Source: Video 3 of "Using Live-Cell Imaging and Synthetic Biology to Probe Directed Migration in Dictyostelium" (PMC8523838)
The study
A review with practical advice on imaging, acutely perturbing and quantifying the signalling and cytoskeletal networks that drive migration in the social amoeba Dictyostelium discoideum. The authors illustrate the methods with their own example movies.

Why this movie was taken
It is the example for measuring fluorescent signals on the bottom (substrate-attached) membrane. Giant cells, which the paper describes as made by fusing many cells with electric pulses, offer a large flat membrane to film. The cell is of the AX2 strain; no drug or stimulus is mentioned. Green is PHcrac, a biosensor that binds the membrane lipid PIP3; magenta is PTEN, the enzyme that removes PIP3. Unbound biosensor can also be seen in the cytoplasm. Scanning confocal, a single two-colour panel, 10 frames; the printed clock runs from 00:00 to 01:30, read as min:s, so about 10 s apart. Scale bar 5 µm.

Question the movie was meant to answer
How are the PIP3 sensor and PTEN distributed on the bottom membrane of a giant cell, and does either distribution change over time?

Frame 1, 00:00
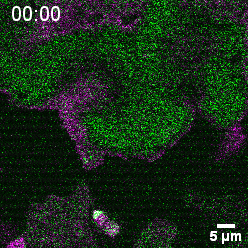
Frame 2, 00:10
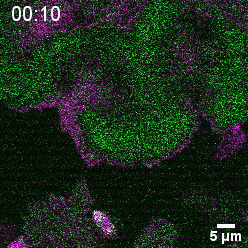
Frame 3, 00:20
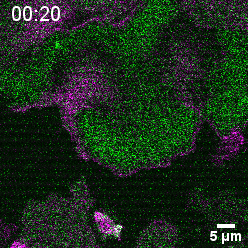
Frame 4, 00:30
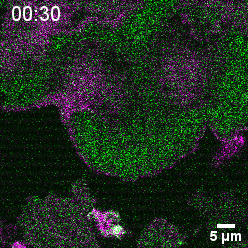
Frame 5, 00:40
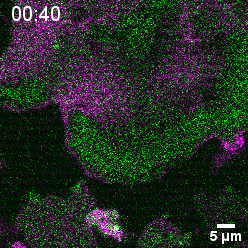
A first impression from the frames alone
Membrane passes through a state low in both PHcrac and PTEN: PHcrac falls first and visible PTEN binds later. Seen: a band several micrometres wide and poor in both reporters surrounds the cleft PTEN at 00:00. At 00:30-00:40 the middle of the central lobe has lost most PHcrac while PTEN there is still low, and PTEN fills it by 00:50-01:00. Known: PTEN degrades PIP3, and PIP3 disfavours stable PTEN binding, so a simple two-state switch would give adjoining borders. Inference: visibly bound PTEN probably does not start the PIP3 loss. Falling PI3-kinase activity, PTEN bound too briefly to see, or slow PIP2 recovery (for example via PI(3,4)P2) could create a refractory interval.

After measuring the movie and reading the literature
Lipid signal fades before its eraser returns
On the underside of one giant amoeba, the front-marking lipid PIP3 fades about 20 seconds before the enzyme PTEN that removes it visibly accumulates, leaving a temporary zone low in both; this order of events is already published.

What could not be tested comes first. This is one cell, ten frames, 10 s apart. No Ras, PI3-kinase, PIP2 or membrane marker was filmed, and no companion movie carries these sensors. The order of events can be checked; the cause cannot.

The order is real. As PIP3-rich membrane reverts, PHcrac falls to its cytoplasmic floor by about 00:30 while PTEN remains close to its PIP3-zone level; PTEN then climbs for the rest of the film. In unsmoothed 4.4 um blocks, PHcrac falls first in 22 of 22, by a median of 21 s, across 5 of 5 separate patches of the cell. The size of the lag depends on the thresholds (11-36 s over nine pairs), its sign does not. Simulated simultaneous exchange gives medians at or below about zero, although its spread shows that single pixels prove little. Where PIP3 advances into PTEN membrane the lag is 15-22 s shorter at every threshold pair, but that rests on three small marginal patches, mostly one. About a fifth of the analysed area is low in both until 00:30, and under 1% by 01:10. A stable neighbouring cell excludes gain drift. Lift-off is unlikely, not excluded: cytoplasmic PHcrac persists, yet is slightly lower there.

The interpretation is half supported. Visible PTEN accumulation does not precede PIP3 loss, but sparse active PTEN in the PIP3 zone is not ruled out. The best account is a wave driven upstream, with PTEN rebinding slowly afterwards. I expected PTEN to advance from existing PTEN areas; its arrival time hardly depends on that distance, so I do not claim it.

The source paper treats front and back as complementary and scans the advancing edge; its Figure 6A shows the gap without comment, and Figure 2C includes a generic refractory state.

The order is already in print. Fukushima and colleagues state that PTEN increase follows PIP3 decrease and PIP2 increase during waves, crediting Arai and colleagues. Since PIP2 mirrored PIP3 there, slow PIP2 recovery is a weaker explanation. The 2011 paper also calls the patterns not strictly complementary and measures a slow, 60 s rise in PTEN. What is left is the mapped zone and the edge asymmetry in one giant cell: a clear illustration of a known delay.

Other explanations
1. PTEN bound too briefly or sparsely to see starts the PIP3 loss (can coexist; about 35% as contributor). For: PTEN-channel signal in the PIP3 zone is above background. Against: no visible rise precedes the fall; PMC6432713 includes PTEN-independent PIP3 loss. Untested here.
2. Slow PIP2 recovery via PI(3,4)P2 as main cause (about 10%). For: PTEN binding needs PIP2. Against: PIP2 mirrors PIP3 with almost the same trace in both directions, though in latrunculin-treated cells.
3. Membrane lifted out of focus (about 7%). For: no membrane dye; PHcrac in the double-low zone is slightly below PTEN-rich membrane (39-40 versus 42-45) and rises from 40 to about 47 in the tracked pixels, in the direction lift-off would give, although those pixels were selected for low PHcrac. Against: signal stays about twice outside background and the same pixels carry bound PHcrac before and PTEN after.
4. Gain, smoothing, threshold or splice artefact (about 3%). Against: unsmoothed blocks, two nulls, stable neighbour, no duplicated frames.
5. Slow return caused by reporter overexpression or a limited PTEN pool (about 10%). Untested.

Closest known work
Nearest: PMC6432713 (Fukushima 2019, opened; text and legend read, figure not viewable). Same: AX2, PIP3 and PTEN waves on attached membrane by TIRF; 'the PTEN increase follows the PIP3 decrease and PIP2 increase' (Fig. 5H,I). Differs: latrunculin and caffeine, ordinary-sized cells, averaged traces at points, PKB PH sensor.
PMC3199247 (BMC Cell Biol 2011, opened). Same: attached membrane; patterns 'not strictly complementary', central actin declines without PTEN increase, linked to PIP3 down-regulation; PTEN enters from borders. Differs: actin, not PIP3, filmed beside PTEN; cells recovering from latrunculin.
PMC6203803 (Matsuoka and Ueda 2018, opened). Mutual inhibition, two states; does not stress the delay.
Arai 2010, cited in PMC6432713 for the crescent orbit, was not in the open collection. Gerisch 2012 was not found (a guessed id in a check was an unrelated paper).
Left as new: only the mapped size and duration of the double-low zone and the edge asymmetry, in one giant cell with no drug mentioned.

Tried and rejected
Simultaneous exchange plus noise: rejected with half-levels (0.7 s) and fixed thresholds (-14 to -1 s). Gain drift: rejected by the neighbour. Spliced or duplicate frames: none. Half-level lag of 32 s: set aside, PTEN not plateaued. Mixed-level null of -11 s: threshold mismatch, not used. PTEN arriving as a pure front from its frame-2 areas: went against me (rho -0.14), so dropped as a claim. Single-pixel lag fractions: no longer used as evidence because the null's upper tail overlaps them. PHcrac comparison for lift-off: biased by selection, only coarse.

